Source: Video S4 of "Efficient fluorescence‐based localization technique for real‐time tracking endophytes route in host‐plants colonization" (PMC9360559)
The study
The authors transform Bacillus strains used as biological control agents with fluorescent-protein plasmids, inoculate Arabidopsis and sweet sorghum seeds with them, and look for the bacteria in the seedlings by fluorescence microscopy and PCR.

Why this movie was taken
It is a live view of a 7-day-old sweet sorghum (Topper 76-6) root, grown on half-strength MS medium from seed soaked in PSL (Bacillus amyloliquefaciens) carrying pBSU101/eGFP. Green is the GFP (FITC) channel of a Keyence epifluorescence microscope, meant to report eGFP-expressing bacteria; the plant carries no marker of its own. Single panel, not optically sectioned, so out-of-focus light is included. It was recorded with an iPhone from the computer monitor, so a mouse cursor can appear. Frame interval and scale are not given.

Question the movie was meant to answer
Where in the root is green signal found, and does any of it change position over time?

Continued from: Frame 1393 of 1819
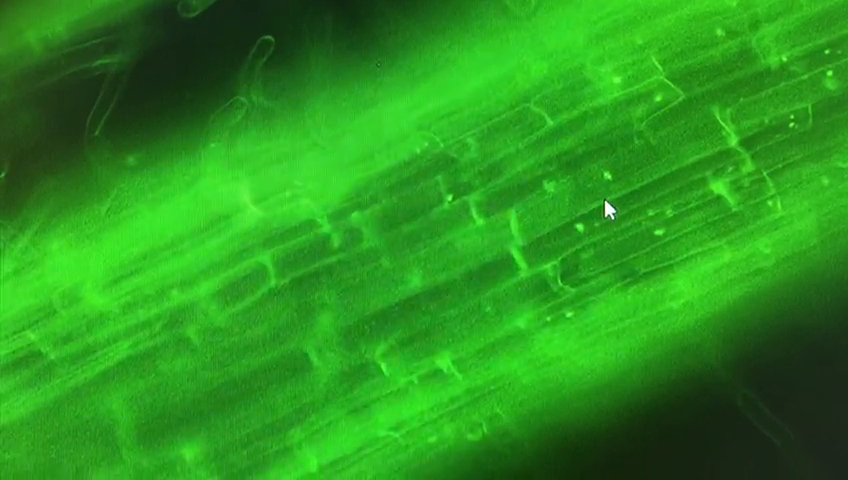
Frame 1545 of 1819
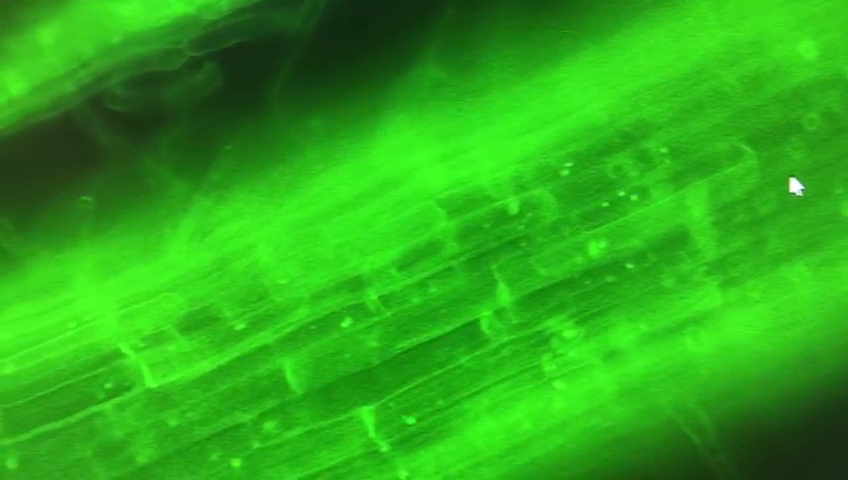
The root's candidate bacteria are again revealed by refocusing, not by new colonization. Bodies and cell outlines hold their arrangement until about frame 1494. By 1520 the focus has moved to another depth, where the second root's walls sharpen and hairs that were crisp blur.

Several compact bodies from the previous depth broaden into pale discs or rings near their expected places, as small bright sources do when defocused. Other bodies become distinct: a loose row within a round-ended cell outline and a cluster near the lower flank. They keep their arrangement as the phone then pans closer, with no visible swimming or streaming.

Small bodies therefore occur at more than one depth, which could reflect attached bacteria spread through spaces between cells. The root's curved surface also spans several depths, though, and plant granules or nuclei still fit, so this does not demonstrate internal colonization. The rings should not be read as hollow colonies or vesicles.

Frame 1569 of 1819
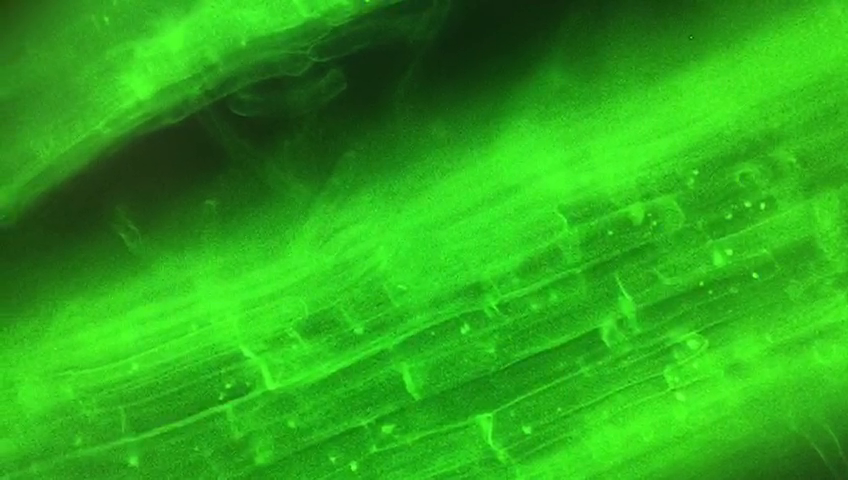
The root's candidate bacteria show no movement of their own, so lasting attachment or fixed plant granules remain the best explanations. The loose row within the round-ended cell outline, the mid-file speck, the lower-flank cluster and the surrounding end walls all shift together with the phone and spread apart by only about 3%, with no body leaving its neighbours as a swimmer or streaming granule should.

Some bodies change in appearance. A pale one in the lower cell files becomes more compact, another beyond the nearby end wall fades, and the lower-flank cluster acquires a clearer rounded outline. These mixed changes probably reflect slight refocusing, not bacterial growth or altered eGFP. The rounded outline could be a cell wall, a nucleus or a defocused granule, so it does not identify a colony.

Two hairs beside the root keep their spacing. One resolves into irregular paired walls around a dim interior, again fitting wall fluorescence, with no distinct body travelling along it to suggest entry.

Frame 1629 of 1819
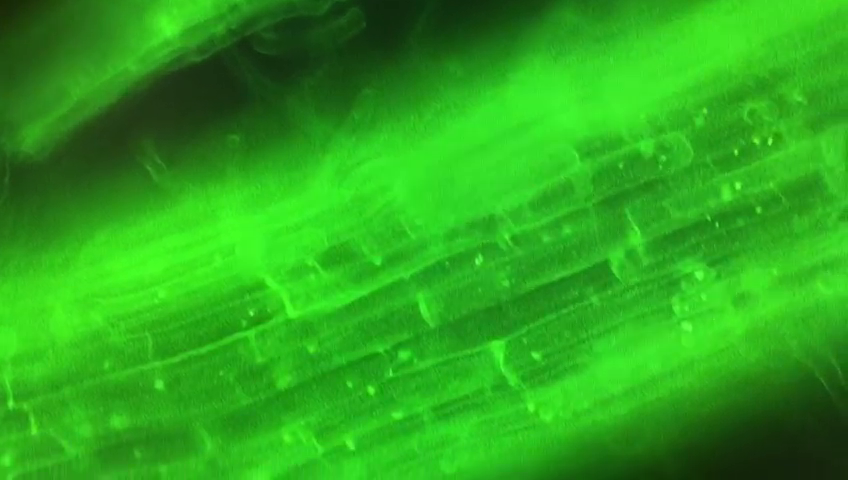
The root's candidate bacteria show no movement of their own, so lasting attachment or fixed plant granules still fit best. The loose row beside the round-ended cell outline, the mid-file specks, the lower-flank cluster and the neighbouring end walls all shift together as the phone pans and draw together by roughly 3%. No body leaves its neighbours. The cluster still sits at the same place, and its small bright parts are easier to see within the rounded outline, but the phone's exposure and contrast also change here, so this is not evidence of growth or more eGFP.

The pan exposes more of the lower cell files, where compact bodies again lie within cell outlines and beside end walls. Such bodies are therefore common along this root. Their regular occurrence in many cells makes nuclei or granules at least as plausible as bacteria.

The second root's bright flank fades at a blunt, blurred edge, probably where it bends out of focus; nothing visibly grows or enters there.

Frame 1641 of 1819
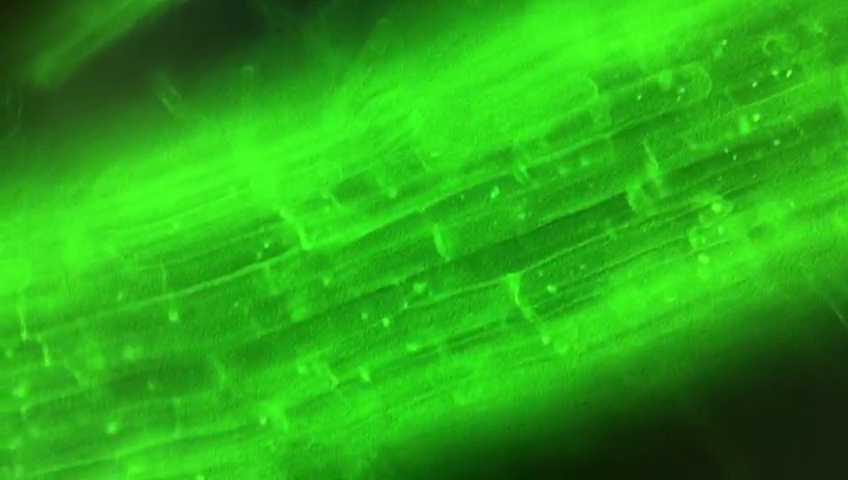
The root's candidate bacteria show no movement of their own, so lasting attachment or fixed plant granules remain the best explanations. The loose row near the round-ended cell outline, the mid-file speck, the lower-flank cluster, the end walls and the short hairs on the upper flank all shift together with the phone, and their spacing holds to within about 1–2%. No body leaves its neighbours as a swimmer or streaming granule should, though a dim single cell could still be missed.

The walls and some bodies look crisper and the flanks brighter, but the whole field pales and recovers with the phone's exposure, so this is not added eGFP. The broad glow on the upper flank stays joined to the same end wall, with faint lengthwise wall lines running through it. That favours overlapping, defocused cell walls over a dense colony. Newly exposed lower files carry more compact bodies in several cell outlines, again as compatible with nuclei or granules as with bacteria.

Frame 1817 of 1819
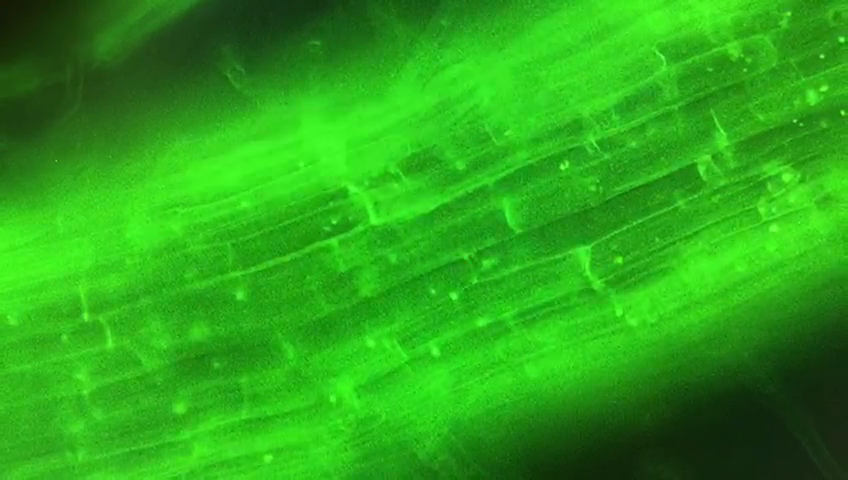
One candidate body creeps while most of the root's others hold their places to the end. Near the upper flank, a short rod-shaped body beside a cross-wall moves by about its own length, away from that wall and deeper into the root's outline, and tips through some 30–40° on the way. The mid-file speck, the lower-flank cluster and the neighbouring end walls meanwhile keep their spacing to about 1%, so the phone does not explain it. Movement so slow is not swimming; an organelle shifting in cytoplasm fits best, though a bacterium drifting in a fluid film cannot be excluded. A late, slight refocus sharpens two end walls and a body beside the main wall junction, while the mid-file speck opens into a small ring. The bodies evidently sit at slightly different depths, and there is no evidence that any has grown or gained eGFP.

Farther along the upper flank, the broad glow ends bluntly, like a cell end, with fine lengthwise lines through it. That fits a defocused surface cell with fluorescent walls better than a colony.

Overall, signal follows walls and small bodies within cell outlines and near end walls. Most bodies do not travel, and a few turn or creep slowly. Bacteria could do this, but so could plant granules or nuclei; an uninoculated root and optical sections would be needed to decide.

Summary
A week-old sorghum root absorbs water and minerals through its epidermis and hairs, while its walls and intercellular spaces offer endophytes a possible way inward. Bacillus from the soaked seed would be expected to settle on such surfaces and, as other work shows, form biofilm there. Throughout the movie (frames 1–1817), this root is mature tissue with no visible growth. Its broad signal follows side walls, end walls and hairs, probably largely as wall autofluorescence. Small compact bodies lie within cell outlines, beside end walls and along the flanks. Most keep their places against the walls while the phone pans and zooms; at 525 the mid-root speck has only left the view. A few do not. Between 37 and 1157 the speck's fainter neighbour creeps along its cell file by about two of its own widths, and between 673 and 1157 a two-lobed body turns through nearly a right angle. Focus drifts off by about 1241, returns near 1265 and moves to a new depth by 1320, then changes again between 1494 and 1520, revealing other bodies and sharpening blurred patches into cross-walls. Between 1641 and 1817 another body creeps about its own length.

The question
The movie answers this partly. Location in the plane of view is fairly clear: signal follows walls and hairs, and compact bodies lie within cell outlines, near end walls and along the flanks (frames 1, 901, 1393, 1817). Frames 1393, 1545 and 1817 show bodies at several depths, but without optical sections they cannot be assigned to the surface, the apoplast or cell interiors. Some signal does change position, slowly: a few bodies creep or turn against still walls (265, 901, 1157, 1817), while most, including the mid-root speck, do not. The large apparent shifts come from the phone. No body swims visibly, though dim or fast single cells could be missed. Whether the signal, moving or still, is eGFP-expressing bacteria is not answered, because no uninoculated root is shown.

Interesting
1. A few bodies move independently of one another: one turns by about 90° between 673 and 1157, two creep along their files in opposite directions (37–1157), and one creeps and tips beside a cross-wall (1641–1817). I am confident of the motion, because neighbouring walls and the mid-root speck stay still, and the turn happens while wall sharpness is steady. Organelles or nuclei moved by myosin XI on actin [PMC13680970] are my best guess; bacteria drifting in fluid are possible. Actin or myosin inhibitors, and the same view of an uninoculated root, would test this.

2. Compact bodies recur in many cell outlines, often singly (1393, 1629, 1817). They could be nuclei, plastids or other granules rather than colonies. I am confident they recur, not of what they are. DNA staining, emission spectra and uninoculated or empty-plasmid roots would test this.

3. Small bodies gather beside some end walls, and others form a loose row and a lower-flank cluster (653, 1545, 1817). Bacteria could be settling at cell junctions where apoplastic fluid and solutes collect. Confidence is low. Confocal stacks with a wall stain, plus immunolabelling or FISH for Bacillus, would place and identify them.

